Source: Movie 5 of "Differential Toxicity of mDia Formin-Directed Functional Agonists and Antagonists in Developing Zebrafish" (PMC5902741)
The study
The authors put live zebrafish embryos, from 2 days post-fertilization, in medium containing small molecules or peptides that inhibit or activate mDia formins (proteins that assemble actin filaments and stabilize microtubules), and examine the embryos for effects on development and physiology. SMIFH2 is the formin inhibitor.

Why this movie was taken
It belongs to a set of six comparing untreated, DMSO (vehicle) and 0.1, 1, 5 and 10 µM SMIFH2. This one should be 5 µM SMIFH2, given at 48 h post-fertilization for 4 h. The embryo is anaesthetised with tricaine. Single greyscale transmitted-light view, no fluorescent marker; strain not stated for this movie. The legend says it shows the cardinal vein near the urogenital opening and the yolk extension (legend and text differ on the exact position). 150 frames over about 10 s (printed clock 1:24:20 to 1:24:30 PM). Scale bar 100 µm.

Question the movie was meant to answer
What is the state of vascular flow in this region after this treatment?

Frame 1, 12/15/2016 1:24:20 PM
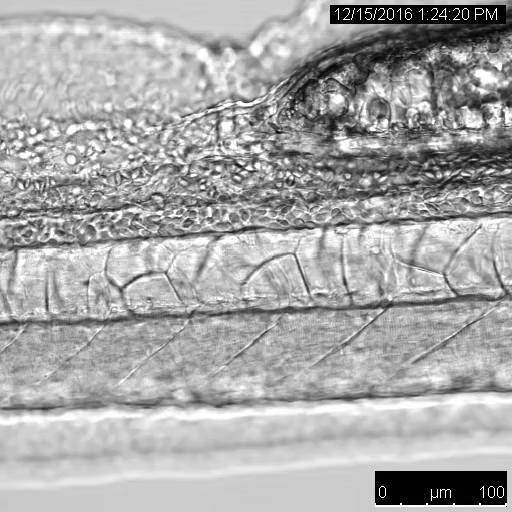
This is the trunk of a roughly two-day zebrafish embryo where the yolk extension ends near the urogenital opening. The notochord, with its large vacuolated cells, stiffens the axis, and segmented muscle and the spinal cord lie dorsal to it. On its ventral side the dorsal aorta normally carries blood tailward in pulses, and the cardinal vein returns it toward the heart more steadily. Flow therefore depends on heartbeat, open vessels and deformable nucleated erythrocytes. mDia formins build actin filaments and stabilize microtubules, so SMIFH2 could affect heart muscle, endothelium or blood cells; the movie tests whether blood still moves after four hours at what should be 5 µM.

A band about 20 µm wide directly beneath the notochord is packed with sharply outlined cells roughly 10 µm across, probably erythrocytes crowding the aorta. More ventrally, where the vein should run, lens-shaped cells look like erythrocytes seen edge-on. Such dense packing and crisp outlines suggest slow or stopped blood, but a short exposure could also freeze moving cells, so one frame cannot settle it. The notochord cells and muscle boundaries look orderly, with no obvious gross tissue breakdown here. If flow is impaired, this view alone cannot separate a weak heart from a local blockage.

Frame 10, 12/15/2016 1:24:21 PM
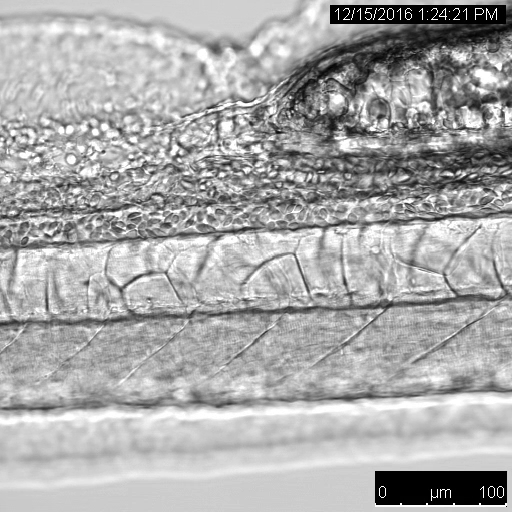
Blood is still circulating here, and the aorta already shows a heartbeat-driven pulse. The packed erythrocytes under the notochord travel tailward, away from the yolk extension, as expected of arterial blood. They slow from about 30 to 15 µm per second over the first 0.45 s, then speed up again to over 30 as a new push arrives. Notochord cell walls and muscle boundaries hold still, so this is flow inside a vessel and not movement of the embryo; tight packing here does not mean stopped blood.

Venous blood returns headward in two channels that converge just behind the yolk extension. In the thin dorsal channel a short stack of lens-shaped erythrocytes advances about 18 µm in 0.6 s, near 30 µm per second. In the ventral channel brighter rounded erythrocytes drift at about 25. Both veins run almost steadily, as expected once the tail vessels have damped the pulse.

This is slow: elsewhere the aorta at two days averages about 390 µm per second [PMC9598615]. A weak stroke, high resistance and tricaine are all possible causes.

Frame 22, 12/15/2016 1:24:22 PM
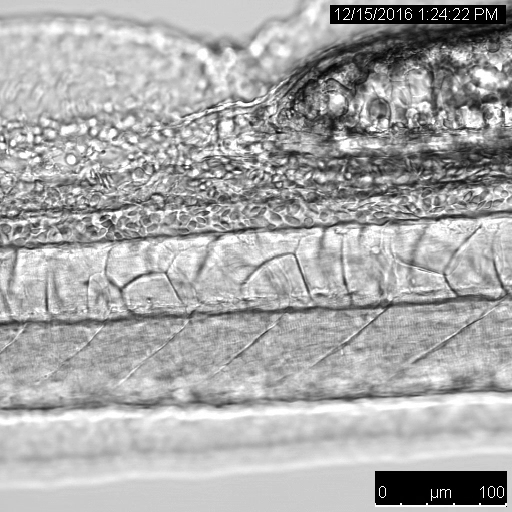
The aorta completes a push and receives the next one. Its erythrocytes peak near 39 µm per second at the start, slow to about 16 after half a second, then accelerate again to about 34 by the end. A distinctive cluster of dark, elongated erythrocytes beneath the notochord keeps its arrangement through this, and the column moves about 22 µm tailward in 0.8 s. Two upstrokes some 0.7 s apart suggest a rate of roughly 80-90 beats per minute, and the blood never stops between them. Even the fast phase is an order of magnitude below the aortic speeds reported at this age.

On the venous side, edge-on erythrocytes in the thin dorsal channel bunch into a short stack while moving headward at about 30 µm per second, the same pace as before. They are probably lining up single file because the channel is narrow, not because flow has slowed. Slow flow in both artery and vein favours weak propulsion or high resistance throughout the circuit over a purely venous block.

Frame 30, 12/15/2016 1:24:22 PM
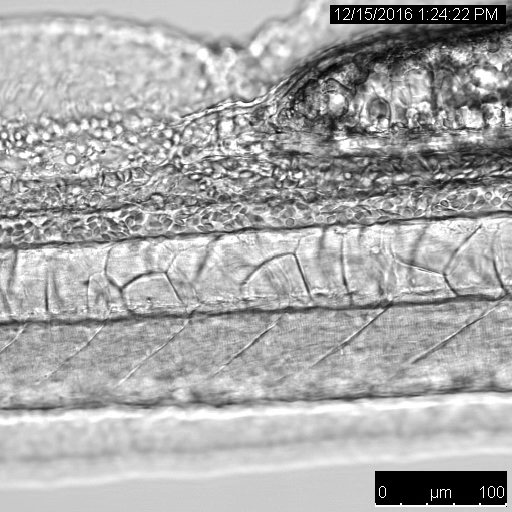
The aorta now runs through the relaxation phase of its cycle. Its erythrocytes slow from about 32 to 14 µm per second over nearly half a second and only begin to speed up in the last 0.1 s. They travel about 12 µm tailward in all, and the dark cluster under the notochord can be followed throughout. The decline is gradual and stays above zero, so stored pressure in the arterial tree probably keeps the column creeping between beats.

The venous stack moves headward by about 16 µm in the same half second and loosens into separately spaced lens-shaped cells. Its pace, near 30 µm per second, does not follow the aortic slowing. The erythrocytes therefore are not firmly stuck together, and the pulse is largely smoothed out by the time blood reaches this vein. In the ventral channel a row of rounded erythrocytes advances at a little over 20 µm per second toward the point where the two channels join, behind the yolk extension. Flow is slow, but all three streams remain open here.

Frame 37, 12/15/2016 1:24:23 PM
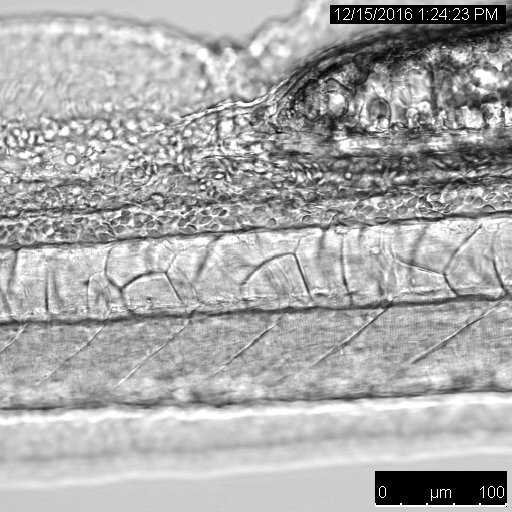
The aorta receives its next push, and it is a weak one. Its erythrocytes rise from about 22 to only 28 µm per second, less than the 34-39 of the previous two beats, then hold near 25 instead of falling sharply. They move about 12 µm tailward in half a second and can be followed all the way. A smaller stroke or a fuller arterial tree could both blunt one beat, and a single example cannot tell them apart.

The venous stack travels headward by about 15 µm over the same half second at an even pace of about 32 µm per second. No surge follows the aortic push after a delay, so the vein gives no sign of transmitted arterial pulses. Its lens-shaped erythrocytes change spacing as they go, so they still slide as separate cells. Return remains slow but open; weak pumping, resistance downstream and anaesthetic effects all remain possible.

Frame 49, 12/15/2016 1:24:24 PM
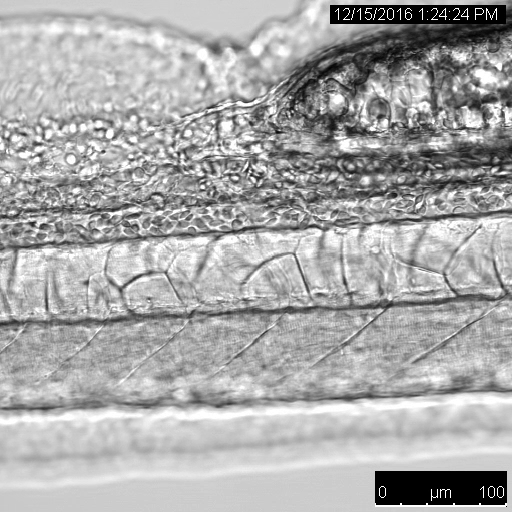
The aorta completes another beat, so a regular rhythm is now clear. Its erythrocytes slow to about 18 µm per second, surge to 34 within the next 0.3 s, and slow to about 19 again. Four successive lulls, counted from the first, are spaced 0.69-0.76 s apart, which gives a heart rate of about 82 per minute. That is well below the roughly 140 measured in unanaesthetised two-day embryos even at 22 °C [PMC2291041], and SMIFH2, tricaine and temperature could each contribute. The beat is regular, but each one moves the column only 15-20 µm, so a small output per beat probably matters more than the rate.

In the thin dorsal venous channel, erythrocytes advance headward about 25 µm over the 0.8 s and pass into the confluence behind the yolk extension. The stack seen earlier has gone through, so it was a travelling group of cells and not a clot. The ventral channel runs in parallel at about 23 µm per second.

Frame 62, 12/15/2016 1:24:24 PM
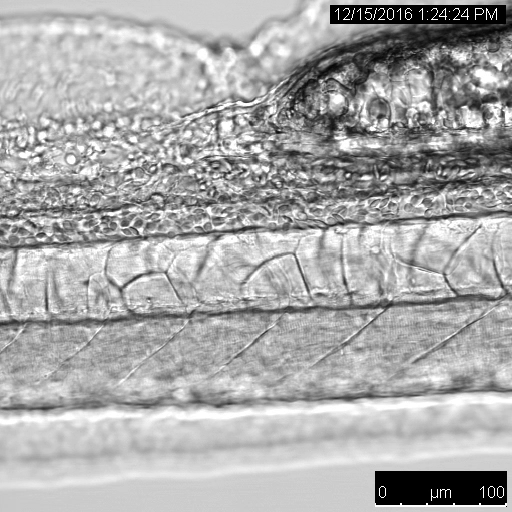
The aorta delivers one full beat in this interval of just under a second. Its erythrocytes rise from about 19 to 37 µm per second, then decay slowly to 14 before the next push starts at the end. They move about 21 µm tailward and remain traceable. The timing matches the earlier beats, so the rate of about 80 per minute gains support.

The thin dorsal venous channel now carries fewer dark, edge-on erythrocytes: the earlier stack has left through the confluence and a more sparsely filled stretch of blood follows at the same pace, near 27 µm per second. Stacks therefore come and go because erythrocytes arrive in clusters separated by plasma, without a queue that fills and drains. The ventral channel keeps moving at about 22 µm per second, and its rounded cells change arrangement as they travel.

A few rounded cells between these streams stay in place throughout. They are probably tissue cells outside the lumen, or cells held against a vessel wall, and do not obstruct the moving blood. A complete block remains unlikely here.

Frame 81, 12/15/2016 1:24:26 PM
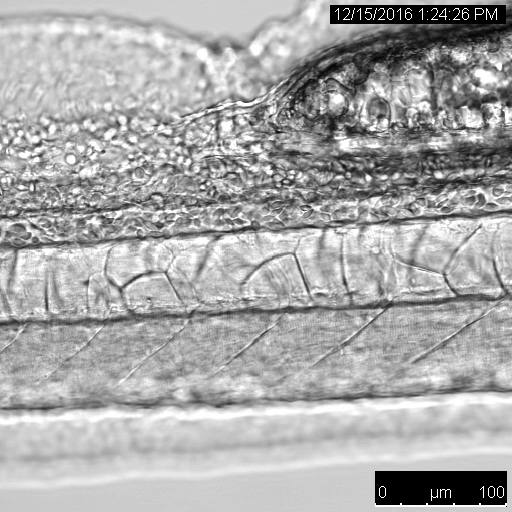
The aorta goes through two pushes in 1.3 s. The first, already under way, reaches 38 µm per second and stays above 30 for about a third of a second before fading to 17. The second reaches 35 about 0.75 s after the first and fades again by the end. The erythrocytes move about 38 µm tailward overall, and the spacing keeps to the rhythm of about 80 beats per minute. The heart is therefore slow but regular, and no beat appears to be skipped.

Venous erythrocytes move headward without pause, at about 27 µm per second in the thin dorsal channel and 24 in the ventral one. After the sparse stretch, a new group of edge-on erythrocytes enters the dorsal channel from its tailward end. Return is steady while the aorta pulses, as expected of veins lying beyond a network of small vessels. Blood moves little with each beat, so a small stroke or raised resistance must explain more of the slow flow than the rate can, though tricaine is not separable from SMIFH2 here.

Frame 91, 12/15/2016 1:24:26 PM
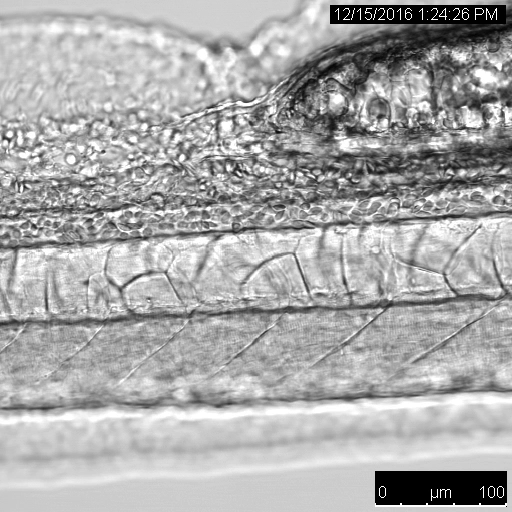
The aorta gives one complete beat here. Its erythrocytes slow to about 17 µm per second, rise to 32, and are easing back toward 23 at the end. They move about 17 µm tailward in 0.7 s. The lull is brief because at this rate the whole cycle lasts only about three quarters of a second. Broad pale gaps give way to more evenly packed, outlined cells as a different stretch of blood passes, so packing varies along the column without the vessel changing.

Venous return stays steady. Well tailward of the yolk extension, a small dark group of edge-on erythrocytes enters the thin dorsal channel and advances headward at about 25 µm per second. Farther along, where the channel is narrower, cells run slightly faster, at 30-35 µm per second. That is what a continuous stream does on entering a narrower tube, and it speaks against blood piling up behind a bottleneck. Tilted, lens-shaped cells still cluster where the two channels join, but they pass on headward.

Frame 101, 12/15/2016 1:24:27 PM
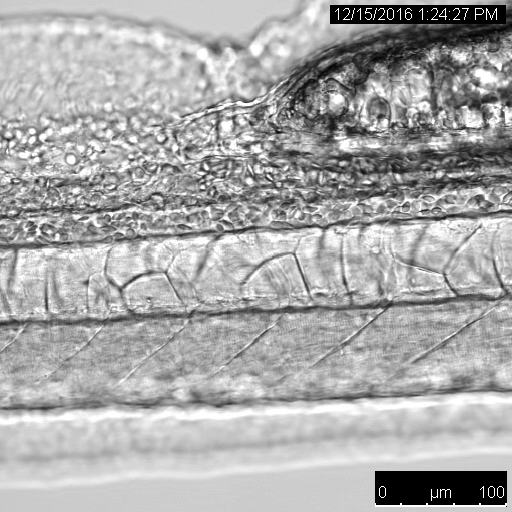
The aorta passes from a slow phase through a push and begins to slow again. Its erythrocytes fall to about 16 µm per second, accelerate to 36 within 0.3 s, and are still moving at about 26 at the end. They travel about 18 µm tailward. Rounded cells lying against the notochord side can be followed throughout and lag slightly behind cells in mid-vessel, as viscous drag at the wall would produce. The beat falls on the same rhythm as before, about 80 per minute, so no beats were hidden in the earlier fast stretches.

In the vein, the small group of edge-on erythrocytes well behind the yolk extension continues headward at about 25-30 µm per second, without stalling. Other lens-shaped cells leave the mouth of the dorsal channel and join the ventral stream. Venous return is open, even and slow, so the small advance per beat now matters more than heart rate.

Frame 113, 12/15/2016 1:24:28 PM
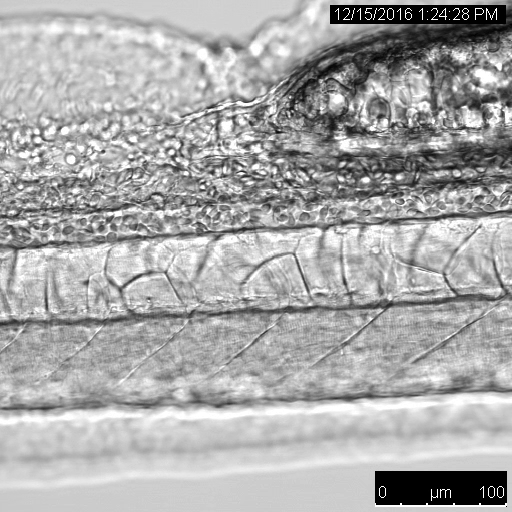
The aorta completes another beat on the same rhythm. Its erythrocytes slow to about 15 µm per second, surge to 34, and are still moving near 30 as the interval closes. They advance about 21 µm tailward in 0.8 s. A rounded cell lying against the notochord can be followed throughout and moves more slowly, just under 20 µm per second, because flow drags at the wall. Wall cells therefore understate the speed of the stream.

In the vein, lens-shaped erythrocytes in the dorsal channel travel headward at about 27 µm per second in several loose clusters, and those nearest the yolk extension turn and tilt as they enter the confluence. Blood moves through both vessels without a full stop. Aortic flow in its slowest phase is still nearly half of its fastest, so the arteries carry some flow into relaxation, and the low speed reflects little blood moved per beat.

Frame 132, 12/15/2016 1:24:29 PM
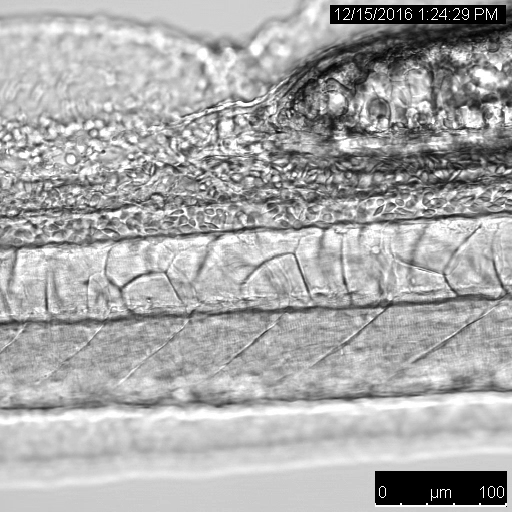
The aorta delivers two more beats in 1.3 s. Its erythrocytes slow to 15 µm per second and rise to 32, then slow to 16 and rise to 34 again, with the two lulls about 0.76 s apart. They move some 32 µm tailward. A rounded cell against the notochord advances more slowly than the mid-stream cells but does not stop. The rate thus stays near 80 per minute, with no missed beat.

In the vein, most erythrocytes in the dorsal channel keep moving headward at about 28 µm per second, with new edge-on cells entering from the tail end. One edge-on erythrocyte behaves differently: it hesitates near the mouth of the channel, just before the confluence, creeping only 5-10 µm in about a second while the ventral channel keeps flowing. It is probably turning in the tight opening or brushing the wall. This is a brief local delay to single cells, and it does not hold up the whole return. Slow flow throughout the circuit still needs another cause, such as weak stroke or raised resistance, and SMIFH2 and tricaine remain inseparable here.

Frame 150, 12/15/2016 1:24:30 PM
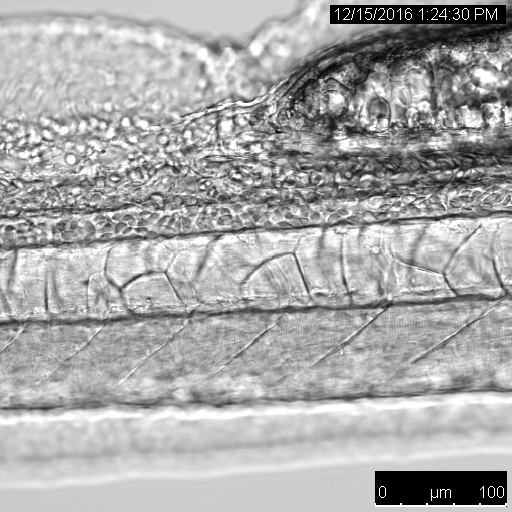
The aorta ends as it began, pulsing slowly and regularly. Its erythrocytes ease to 18 µm per second, rise to 34, slow to 14, and are accelerating again to nearly 30 in the last frames. They move about 30 µm tailward in 1.2 s. Thirteen full cycles over the movie average 0.74 s, or about 81 beats per minute, and individual cycles differ by less than a tenth of a second. The heart's rhythm is therefore intact while each beat moves the aortic column only about 19 µm, at a mean speed near 25 µm per second.

Venous erythrocytes continue headward at about 27 µm per second in the dorsal channel and 23 in the ventral one, without a lasting plug. Blood thus still circulates in both vessels at what should be 5 µM SMIFH2, with pulsatile arterial flow and steady, very slow return. No stream of erythrocytes is seen climbing between the segments from the aorta, so perfusion of the intersegmental vessels in this view is probably poor. A regular beat with such slow flow points to a small stroke or high resistance more than to infrequent pumping.

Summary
In this roughly two-day embryo, the heart drives erythrocytes tailward through the dorsal aorta under the notochord, and two venous channels return them headward, joining just behind the yolk extension. Blood circulated throughout, from 1:24:20 to 1:24:30, while notochord and muscle held still. Aortic flow was pulsatile but very slow: it swung between about 15 µm per second in lulls and 28-39 in pushes, averaged about 25, and never stopped. Pushes came every 0.69-0.76 s, about 81 per minute, with no missed beat. Each beat moved the column only about 19 µm. Venous flow was steady, about 23 µm per second in the ventral channel and 28 in the thin dorsal one. Erythrocytes passed along the dorsal channel in edge-on groups that loosened and moved on; only an occasional cell hesitated near its mouth (1:24:28-30). The beat is regular, so infrequent pumping cannot explain most of the slowness; a small stroke or high resistance fits better.

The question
At what should be 5 µM SMIFH2, artery and vein are open but flow is severely reduced. In the companion untreated, DMSO, 0.1 and 1 µM movies, aortic cells move at about 55-150 µm per second even in their slowest phase and at several hundred in pushes, and veins run near 130-220. At what should be 10 µM, the aortic column mostly rocks in place. Heart rate differs far less: 88-95 per minute in those four movies, 81 here and roughly 70 at 10 µM. Moving erythrocytes cross the segments in intersegmental vessels in the four faster movies, whereas here only one faint patch of movement shows in dorsal muscle. The step between 1 and 5 µM therefore suggests a dose-dependent loss of flow, with vessels still open. It is one embryo per dose, filmed in order of rising dose over about an hour, so animal differences and time under tricaine could contribute. Tricaine lowers heart wall motion before rate in other embryos [PMC2291041], so it could mimic part of this.

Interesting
First, flow falls several-fold to more than tenfold while heart rate falls only by about a tenth. This suggests a weak stroke, narrowed vessels or blood that resists flow. I am confident of the speeds and rate, not of the cause. SMIFH2 also inhibits several myosins, including skeletal muscle myosin in vitro [PMC8121067], so weak contraction need not mean formin loss. Film heart and aorta together at high speed, with DMSO controls in mixed order and a formin knockdown.

Second, aortic erythrocytes look more tightly packed here than in the vehicle movie, and intersegmental flow is nearly absent. Slow blood may concentrate erythrocytes and leave the side branches without enough pressure; branches outside the focal plane could be missed. Image endothelial and erythrocyte reporters (kdrl and gata1) to measure lumen width, cell density and branch flow. Edge-on rows of erythrocytes also occur in the DMSO movie, so stacking alone is not a drug effect.

Third, one bright, rounded cell between the two venous channels keeps its place throughout while blood moves on both sides. It could be an attached blood or immune cell, or a tissue cell outside the lumen. I am confident it stays, but not of its identity. Macrophage, neutrophil and endothelial reporters, filmed for longer, would distinguish these.

